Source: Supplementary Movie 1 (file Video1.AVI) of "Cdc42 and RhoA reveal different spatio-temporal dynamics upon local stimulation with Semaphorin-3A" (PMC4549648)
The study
The authors use FRET microscopy to follow the small GTPases RhoA and Cdc42 in NG108-15 neuroblastoma cells on laminin, while delivering the guidance molecule Semaphorin-3A (Sema3A) locally with optically trapped vesicles or coated beads.

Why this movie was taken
It is the RhoA example of vesicle stimulation. The cell expresses a two-part FRET sensor: mEGFP-RhoA and mCherry-Rhotekin(RBD)-mCherry, which binds active RhoA. Each frame is a corrected FRET/EGFP ratio image in 8-bit colour: warm colours mean higher RhoA activity, cold colours lower; areas outside the cell mask are black. The magenta cross marks the lipid vesicle filled with 1 µM Sema3A, broken by a UV laser pulse; recording follows the break. The red line is the initial cell edge. Single panel, 4 s between frames, printed clock 0 to 896 s, scale bar 20 µm.

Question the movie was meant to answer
Does RhoA activity change after local Sema3A release, where and when, and how does any change relate to the behaviour of the cell edge?

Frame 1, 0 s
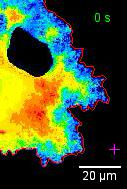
The system is part of a large, lamellar growth cone of an NG108-15 neuroblastoma cell on laminin, where RhoA helps set the balance between protrusion and retraction. RhoA cycles between GDP- and GTP-bound forms. GTP-RhoA engages effectors such as ROCK, which raises myosin II contractility, and formins, which assemble actin. In this sensor, active mEGFP-RhoA recruits the mCherry-flanked Rhotekin domain, so a higher FRET/EGFP ratio reports more GTP-RhoA. In neurons, Sema3A binds neuropilin-1/plexin-A receptors and commonly triggers growth cone collapse. The experiment asks whether a local dose activates RhoA, and whether activity precedes edge movement.

At the start the growth cone is spread, with an irregular, toothed margin suggesting small protrusions separated by concave stretches. RhoA activity is already graded: highest in the inner cytoplasm and low in a rim several micrometres wide along most of the free edge. A quiet rim would suit a protrusive lamella, but thin edges can produce false ratio gradients (PMC8418531), and unequal donor and acceptor supply can shape a two-part sensor's ratio. The masked interior region, about 340 µm², may be an opening in the sheet or an excluded zone; it is too large, and oddly placed in a growth cone, to be a likely nucleus. The Sema3A source lies about 15 µm from the nearest lobe, close enough for diffusing protein to arrive within seconds. This frame therefore approximates the baseline, with the edge still on its initial outline.

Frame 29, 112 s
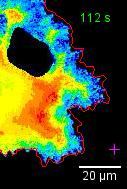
The growth cone raises RhoA activity almost at once in its source-facing lower lobe, and its margin then begins to withdraw. Within about 20 s the ratio climbs from the lobe's inner edge out into its low-activity outer zone, while the upper lobe and the flank beyond it fall slightly. The edge is then still within a fraction of a micrometre of its outline. Clear withdrawal follows from about 60–70 s and reaches roughly 1–2 µm by 112 s along the side of the lower lobe, with smaller gaps at the upper lobe and flank; the lower-left margin stays nearly fixed. The local rise thus precedes visible retraction by some tens of seconds, as expected if Sema3A activates RhoA nearby. There is no recording from before release, though, and small edge shifts are hard to resolve.

The inner hotspots strengthen to about 80–96 s and then partly fade, while high activity extends into the base of the lower lobe. The outermost 2 µm stay low. Probably myosin contractility farther back pulls the edge inward, or edge actin assembly slows. Retraction is broader than the RhoA rise, so transmitted tension, diffusing Sema3A or spontaneous withdrawal may act on the flank.

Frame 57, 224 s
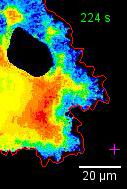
The growth cone keeps withdrawing its margin slowly, without the abrupt collapse that Sema3A can cause in neuronal growth cones. The lower lobe's corner and underside and the upper lobe's tip each lose about another 1 µm or less, and the notch between the lobes recedes late in the interval. The side of the lower lobe, already drawn back, moves less. Adhesions to laminin probably release gradually, or edge actin assembly remains too weak to replace what is pulled inward.

RhoA activity pauses near its early level from about 110 to 200 s, with flickering hotspots, then strengthens again behind the notch from about 208 s. In the cytoplasm between these hotspots and the notch margin, activity rises a little further at fixed sites, so the active zone edges slowly outward rather than travelling inward as a wave from the source-facing membrane. The outermost 2 µm still stay low. This favours sustained contractility behind the edge, perhaps through ROCK and myosin II. Retraction continues through the RhoA pause, so a further rise is not needed to keep the edge moving.

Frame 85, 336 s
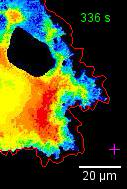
The growth cone now withdraws most on the flank beyond the upper lobe, where the margin retreats by roughly 2–3 µm, mostly after about 260 s. The side of the lower lobe nearer the source draws in about 1–1.5 µm, while the upper lobe's pointed tip hardly moves, perhaps held by laminin adhesions. From about 300–320 s, small gaps open within the flank's low-activity sheet, probably where the lamella thins and its cytoplasm drains inward, although the mask would also drop dim pixels.

RhoA activity makes its largest climb behind the notch: the separate hotspots join by about 260–300 s into a band that persists to 336 s. Activity also spreads outward at fixed sites, so that the border of intermediate activity now lies up to nearly 4 µm closer to the lower lobe's side than at the start. This strengthens the case for contractile signalling on the source-facing side, reaching toward its edge. Yet the fastest-retreating flank, far from the source, shows no comparable rise. Probably transmitted actomyosin tension or weak local protrusion drives it; local RhoA activation alone does not explain where the edge retracts.

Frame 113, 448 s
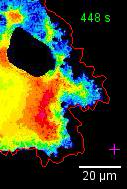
The growth cone keeps retracting while its RhoA response approaches a plateau. The lower lobe's source-facing corner draws in by about 1.5 µm and the upper lobe's pointed tip by 1–2 µm, so any adhesion holding that tip has probably weakened. On the flank, the thin outer strip enclosing one of the gaps breaks between about 392 and 412 s. The gap becomes an open cleft, leaving a narrow strip of cytoplasm beside the masked region, which is a true bridge only if that region is an opening. This supports real thinning and withdrawal of the lamella, more than mask flicker alone.

RhoA activity in the inner band climbs only slightly further, and its core stays in place. Activity between the band and the notch margin, however, still rises at fixed sites while the margin approaches, so the quiet rim is both shortened and partly activated. That fits ROCK–myosin pulling close behind the edge, although inner cytoplasm moving into the thinned rim could raise the ratio too. The cleft forms without a clear local RhoA rise, so tension or weak adhesion there is a likelier cause.

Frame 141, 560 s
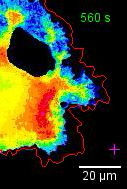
The growth cone keeps retracting while RhoA signalling behind the notch holds a high plateau. The lower lobe's source-facing corner pulls in by about another 2.5–3 µm, gradually, with a ragged, spiky margin around 504–524 s that may reflect uneven release of adhesions. The upper lobe's tip moves only about 0.5 µm.

The inner RhoA band fluctuates but neither climbs steadily nor moves outward as a wave. Sustained activity, rather than a further rise, therefore accompanies this withdrawal, consistent with continued ROCK–myosin tension. The earlier outward spread has also stopped: activity at fixed sites near the notch margin no longer rises, so by 560 s intermediate activity lies closer to the lower lobe's edge because the edge has come inward.

On the flank, one remaining gap fills in after about 504 s and the sheet becomes more continuous, while the cleft beside the narrow bridge stays open. Cytoplasm probably gathers as the lamella shortens, so thinning there is partly reversible.

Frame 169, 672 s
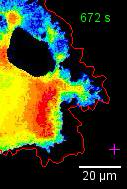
The growth cone keeps contracting under a sustained RhoA plateau. The lower lobe's source-facing side draws in about 1.2 µm, much as in earlier intervals, while its corner moves less than before. The side has thus withdrawn at roughly 0.5–0.6 µm per minute both before and after RhoA activity climbed. Activity here therefore does not set retraction speed by itself; adhesion, edge actin assembly and remaining slack in the lamella probably matter too. The inner band keeps its place, but its highest spots shift from its lower to its upper half from about 600 s. The quiet rim on this side is now very thin, so intermediate activity lies almost at the margin.

The upper lobe's ragged tip makes little net movement, while its stalk narrows from about 12 to 8 µm. A thin strand across the notch disappears between about 636 and 652 s, probably as a weakly attached remnant retracts. RhoA activity along the stalk's core stays intermediate and does not rise, so narrowing needs no local activation.

On the flank, the bridge thins to roughly 1–1.5 µm, and a new small gap next to the masked region, at a different site from the one that filled, persists from about 590 s. Thinning continues, probably under tension.

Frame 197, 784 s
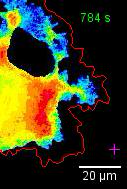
The growth cone keeps reeling in its lamella against a steady RhoA plateau, and the upper lobe now changes most. Its tip withdraws about 1–2 µm, its stalk narrows to about 5 µm as the underside notch deepens, and its ragged end becomes a more compact head. Adhesions under the head probably still hold while tension and cytoplasmic drainage thin the stalk. Intermediate RhoA activity remains along the stalk's core, but the head stays low, so the narrowing needs no new local activation.

The source-facing side of the lower lobe draws in only about 1 µm more, mainly near the notch. The inner RhoA band flickers without a lasting rise or outward spread, again separating activity level from retraction speed.

On the flank, the thin bridge lengthens without breaking as its broader base narrows, suggesting a strand under tension. Short spikes stand out along the margin, perhaps retraction fibres left at adhesions, although filopodia are possible. The small gap next to the masked region closes by about 704 s, but from about 736 s another reopens farther out, where the sheet had thinned and filled in earlier. Thinning there is thus reversible, and recurs at a weak site.

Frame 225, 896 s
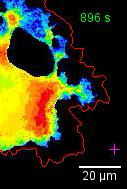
The growth cone ends the recording still withdrawing slowly, with no recovery of protrusion and no sudden collapse; by now about a third of its visible area is gone, a gradual, partial collapse. The notch-facing side of the lower lobe draws in about another 1 µm, leaving small tabs at its corner that are probably held by residual adhesions. The upper lobe's head shrinks on a stalk now about 4 µm wide, and its low-activity tip draws in by about 1.5 µm.

On the flank, the outer gap that had just reopened grows to about 13 µm², its largest size, so its earlier filling was only temporary. The bridge lengthens but survives, consistent with a lamella thinning under tension.

The inner RhoA band largely holds its plateau, fading slightly in its lower half as the edge approaches. Over the whole movie, RhoA activity first rises in the source-facing lobe within about 20 s, before visible retraction; its main rise comes at about 210–310 s, with retraction under way, and it then stays high. This order fits Sema3A activating RhoA and ROCK–myosin pulling the edge in, but without a pre-release baseline, control vesicle or RhoA inhibition this movie cannot show that Sema3A caused the rise or that RhoA drove the withdrawal.

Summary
RhoA-GTP can promote ROCK–myosin contractility and formin-driven actin assembly, so its activity shapes how a cell holds or withdraws its edge. At 0 s this NG108-15 growth cone is spread on laminin, with high RhoA activity in the inner cytoplasm and a low rim. Within about 20 s activity rises across the source-facing lower lobe; from about 60–70 s the margin visibly withdraws. After a pause, separate hotspots behind the notch join into a band by about 260–300 s. Most of the rise is complete by about 310 s, and activity then flickers around a plateau to 896 s. The band's core barely moves, but its outer border spreads 2–4 µm toward the approaching margin by about 450 s.

The lower lobe's corner retracts about 11 µm overall and its side about 8 µm. The upper lobe shrinks to a head on a thin stalk. On the far flank, the lamella opens a cleft at about 392–412 s and keeps a narrow bridge. About a third of the visible area is lost. Withdrawal is gradual, probably through sustained tension, slow adhesion release and weak protrusion. The growth cone shows no net recovery and no abrupt collapse.

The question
Partly answered. RhoA activity rises after the vesicle is broken, and does so locally: in the lobe facing the source within about 20 s, then most strongly in a band behind the notch at about 210–310 s. The outermost 2 µm stay comparatively low until late. The first rise precedes visible retraction by some tens of seconds, but the larger rise comes while the edge is already moving. The lower lobe's side withdraws at a nearly constant 0.5–0.6 µm per minute while activity climbs and then levels off, and the flank withdraws without a comparable local rise, so activity level does not set speed or place alone. Without a pre-release baseline, control vesicle or RhoA inhibition, the movie cannot show that Sema3A caused either change, or that RhoA drove withdrawal. The companion Cdc42 movie, also with Sema3A, likewise shows an inner ratio rise over minutes, so the slow part of the rise is not unique to RhoA.

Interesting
1. The band's core stays in place as the margin nears it, while activity spreads outward for the first 7 minutes. It may mark a contractile zone where lamella meets the growth cone's centre. The position is clear; the mechanism is a guess, and uneven sensor supply or thickening could contribute. Imaging myosin II alongside a binding-dead Rhotekin sensor, with and without ROCK inhibition, would test this.

2. The flank thins, opens gaps that close and in one place reopen, and leaves a bridge, all without a strong RhoA rise. Tension transmitted from elsewhere is plausible, with moderate confidence, though masking of dim pixels may exaggerate the gaps, and the bridge is real only if the masked region is an opening. Cutting the bridge by laser and measuring recoil, with a volume dye and traction imaging, would separate tension from cytoplasmic drainage.

3. RhoA activity also rises beside the masked region on the side away from the source, between 0 and 448 s, and then levels off like the main band, while the cytoplasm between them stays flat. The rise is clear and is not uniform sensor drift; whether it is a distant response to Sema3A is a guess. Whole-cell imaging with empty vesicles and varied source positions would test this.

